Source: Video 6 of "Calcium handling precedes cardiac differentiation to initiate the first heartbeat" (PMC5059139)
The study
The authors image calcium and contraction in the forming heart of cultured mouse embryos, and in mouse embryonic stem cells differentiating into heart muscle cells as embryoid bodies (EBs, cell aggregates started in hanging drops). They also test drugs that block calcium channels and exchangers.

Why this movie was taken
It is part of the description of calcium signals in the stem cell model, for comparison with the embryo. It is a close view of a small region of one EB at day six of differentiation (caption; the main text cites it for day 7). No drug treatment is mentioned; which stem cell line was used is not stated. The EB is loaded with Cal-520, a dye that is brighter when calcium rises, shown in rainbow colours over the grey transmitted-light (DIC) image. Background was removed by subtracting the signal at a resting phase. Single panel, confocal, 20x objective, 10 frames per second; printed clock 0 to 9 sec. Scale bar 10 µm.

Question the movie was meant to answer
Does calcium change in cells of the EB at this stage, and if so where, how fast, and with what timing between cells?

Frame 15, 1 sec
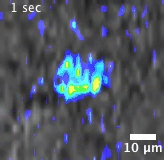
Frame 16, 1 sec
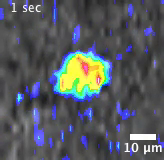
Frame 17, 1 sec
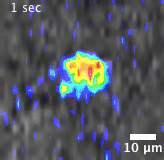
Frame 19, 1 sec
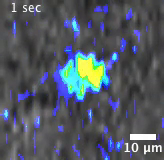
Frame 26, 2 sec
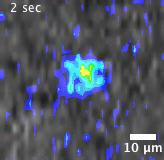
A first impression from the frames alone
One cell-sized domain fires twice alone inside packed tissue. Frames show Cal-520 filling the same roughly 20 µm domain at frames 15 and 49, while no other cell-sized region rises at onset, on the plateau or afterwards. Established knowledge: coupled cardiomyocytes normally fire together. Inference: this may be an early stage in which a single cell, or a small coupled group, has gained excitability before its neighbours are recruited. The neighbours may lack working gap junctions, or may not be excitable yet. Cell identity is not shown, so a non-cardiac firing cell is also possible.

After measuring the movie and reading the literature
One small spot fires alone, already reported
In a ball of mouse stem cells turning into heart, one spot about 19 micrometres wide raises its calcium twice in ten seconds while no comparable rise is seen around it, as the source paper itself shows and plots.

A patch about 19 µm wide in the middle of this embryoid body raises its calcium twice, and no comparable rise is seen in the packed tissue around it. What kind of cell it is, how many cells it holds and why its neighbours are silent were not tested, and this movie cannot test them.

The signal goes from rest to strong in one frame at frame 15 and again at frame 49, peaks within two or three frames, sags to a plateau and is gone about 1.5 s later. Both events fill the same outline (overlap 0.90) with the same internal pattern (correlation 0.91). That is two of two events in one domain.

The silence around it holds up to a limit. Only 1 of 88 cell-sized tiles passes z=3, within what rest frames give by chance. Against this, all five distance bands beyond 4.6 µm are slightly raised during events, and the band just inside reaches t=3.0. The tile test catches a mimicked rise of 27% of the domain's amplitude in 97% of tiles, but one of 19% in only 26%. A weak or touching neighbour could escape. The transmitted-light image does not shift at the onsets.

The best explanation is that one excitable cell, or two or three coupled ones, fires before its neighbours can or do respond. The scan is coarse and a single optical section, so a larger group out of plane remains possible.

The paper already says this. Figure 2-figure supplement 3 shows this very domain and plots its two transients as oscillations in isolated single cells. The text places them in small regions before beating and likens them to the unsynchronised oscillations of the earliest heart crescent; the Discussion speculates that a pacemaker cell may entrain neighbours. Two of four other movies, both embryos, show cells out of step. A day-eight embryoid body fires as a group, which fits a move from lone to collective firing but does not show it in one sample.

One detail is left undiscussed in the passages read. The paper calls these oscillations slow, 0.79 to 11.9 s to peak and fewer than three per minute. This patch peaks in about 0.2 to 0.3 s and repeats after 3.3 s, though no third event follows. All 18 fully recorded embryo sites I measured were slower, but by a different measure, and the quickest took 0.59 s. An intermediate stage is possible; it rests on two events in one patch. The finding as stated is real and already published.

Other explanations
1. Tip or optical slice of a larger synchronous group out of plane (about 15%). For: single optical section, tight crop, interior recruited within 1-2 frames. Against: the same compact footprint twice. Not excluded; no z-stack exists.
2. Neighbours rise below the display cutoff (about 10-15%, overlaps 1). For: 5 of 5 outer bands slightly up, 8-12 px band t=3.0. Against: tiles within null; only rises of about 27% or more are reliably caught.
3. Non-cardiac excitable cell (about 10-15%, overlaps the others). For: no marker in this movie. Against: only plausibility; fast rise with plateau is not specific.
4. Artefact of motion, focus or subtraction (<3%). Against: DIC steady at onsets, surround nearly flat, two similar events.
5. Uneven dye loading making only this patch visible (about 10%, overlaps). The subtraction hides resting brightness; not testable.

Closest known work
PMC5059139 (opened): the source and nearest; same domain, same reading. Left as new: only the timing mismatch with its own SACO definition. PMC3883750 (opened, passages): spontaneous whole-cell Ca2+ transients correlated with action potentials in single ES-derived cardiomyocytes, controls 0.51-0.93 Hz at day 14-16; these are older cells, dissociated, and faster than the 3.3 s (0.30 Hz) interval here; rise times were not compared. PMC4285868 (opened, passages): same group's embryo Ca2+ method; no isolated cells in the passages read. PMC4514823 (opened, passages): agonist responses in isolated ES-derived myocytes. PMC2151640 and PMC22222 are cited leads on Ca2+ oscillations in early heart cells; neither could be opened, so not compared.

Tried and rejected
Neighbour recruitment: tiles stay within the rest-frame null, although 5 of 5 outer bands are slightly raised; neither recruitment nor its complete absence is claimed. A wave inside the domain: lower rows lead at both onsets, but with a line-scanned 97 ms frame this may be scan timing. Contraction: no surround shift at onset; motion inside the domain is hidden by the overlay. Regular pacemaking: an equal interval predicts a third event at frame 83, absent. Media4 kinetics use its printed clock; 11 of 29 sites are cut by the recording ends, so comparison is rough. Media2-4 contents do not match their listed captions in order.

